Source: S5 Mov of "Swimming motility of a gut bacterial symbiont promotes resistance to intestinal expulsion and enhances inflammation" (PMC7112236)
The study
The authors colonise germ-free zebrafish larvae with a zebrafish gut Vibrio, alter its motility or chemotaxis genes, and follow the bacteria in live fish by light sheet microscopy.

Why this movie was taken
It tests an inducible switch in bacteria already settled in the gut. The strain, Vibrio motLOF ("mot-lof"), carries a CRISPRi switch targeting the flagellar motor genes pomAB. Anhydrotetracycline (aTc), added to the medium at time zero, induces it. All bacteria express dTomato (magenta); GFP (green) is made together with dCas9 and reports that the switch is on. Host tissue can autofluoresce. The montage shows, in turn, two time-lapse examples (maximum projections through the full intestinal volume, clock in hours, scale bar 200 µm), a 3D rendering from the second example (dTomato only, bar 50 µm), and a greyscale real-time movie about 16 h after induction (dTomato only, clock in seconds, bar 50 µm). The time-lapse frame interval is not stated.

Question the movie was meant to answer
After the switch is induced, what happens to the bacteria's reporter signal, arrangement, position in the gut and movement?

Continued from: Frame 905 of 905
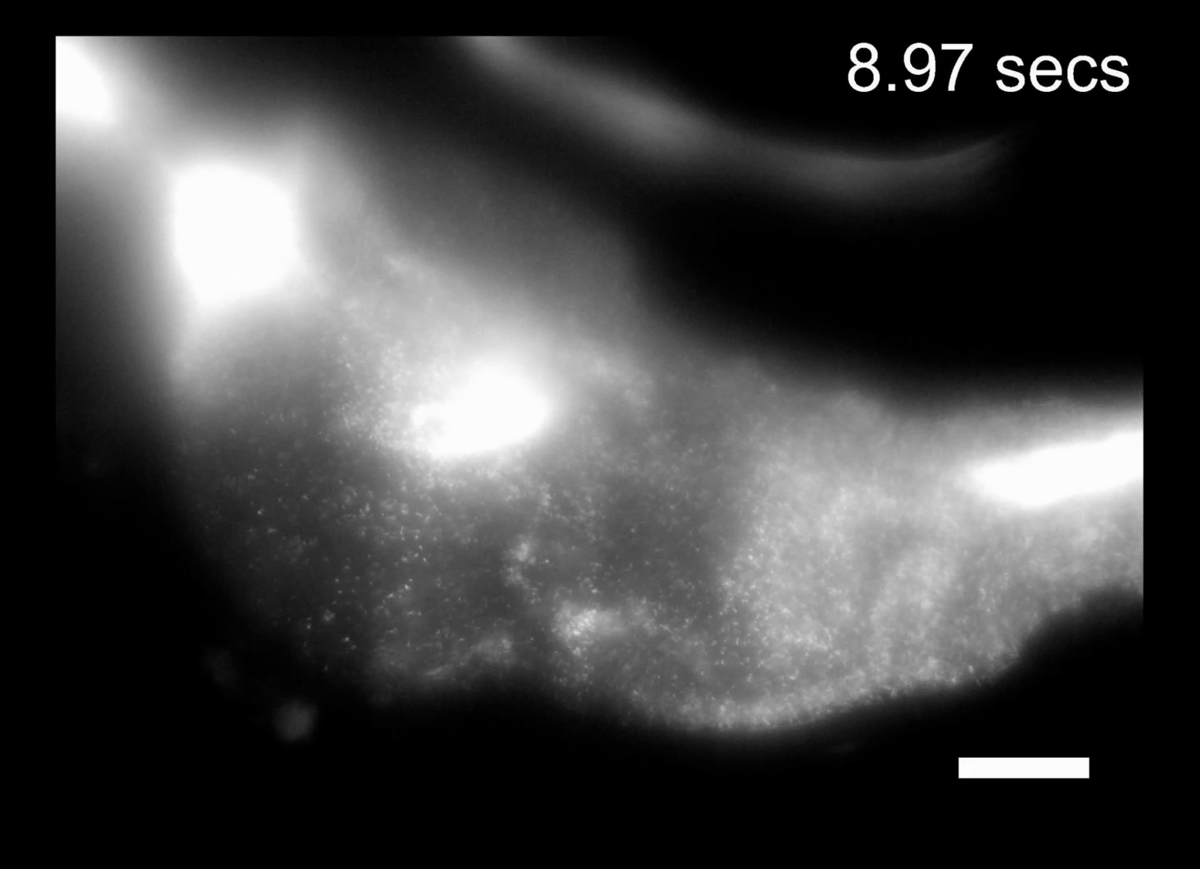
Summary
A swimming Vibrio population can hold its place in a gut whose contractions mix and expel the contents. Blocking new pomAB transcription should remove propulsion gradually, as existing stators are lost or diluted. In the first fish, mostly dispersed, GFP-low bacteria fill the bulb at 1.5 h, fall to less than half by 2.5 h and are nearly gone by 7 h, as masses appear in the midgut and specks, probably expelled cells, spread beneath the posterior gut. GFP appears in the strand leaving the bulb at 3.5–4.5 h and in the bulb at 5.5 h. The bulb refills from 7.5 h, and a large GFP-positive aggregate occupies it by 13–14.5 h, so loss was not one-way. In the second fish, a strand shifts toward the vent between 2 and 7 h. A bulb aggregate grows from the rear of the front mass from 4 h, is an open collection of clumps at 9.5 h, leaves the bulb by 10 h and, after a brief reversal, probably reaches the vent masses by 13.5 h. About 16 h after induction, a contraction shifting toward the head opens the bulb's exit and loose cells stream toward the vent, while packed masses move little. Dispersed bacteria still persist.

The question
The movie answers most of it. Reporter: GFP rises clearly in the first fish (frames 1–133); in the second it is patchy, with early overlap unreliable (177, 299, 601). Arrangement: many bacteria become aggregated, although dispersed cells remain (117–133, 299–511). Position: much of the population shifts toward the vent and one bulb aggregate is transported (299, 517, 601), but the first fish's bulb refills. Movement: loose cells follow the gut's flow, at about 50 µm/s during the contraction and a few µm/s at rest, and followed specks almost never leave their neighbours' path (607–905). They resemble the study's nonmotile Vibrio more than its swimming ones. The movie has no uninduced fish, no pre-induction real-time sequence and no GFP in the real-time view, so cause and per-cell induction remain inferred.

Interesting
1. In the first fish, the bulb thins by 2–2.5 h, before GFP is detected at 3.5–4.5 h. Repression may act before GFP matures, or gut transport may be unrelated to the switch. The order is fairly clear in one fish; the cause is uncertain. Imaging aTc-treated fish carrying a non-targeting guide, and timing swimming speed against GFP, would separate these.

2. The second fish's aggregate resembles an open cup of clumps. Mucus or shed host material may hold it together, which would make cohesion partly a host effect. I am moderately sure of the shape, unsure of the binder. Mucus staining, or comparing clumping in vitro, would test this.

3. Dispersed cells persist, some GFP-positive by 10–12 h, and the first fish's bulb refills from 7.5 h. Non-swimmers may avoid clumping, or incompletely repressed cells may reseed the bulb. Persistence is clear; its source is a guess. Photoconvertible labelling and two-channel real-time tracking would distinguish regrowth, backward mixing and residual swimming.

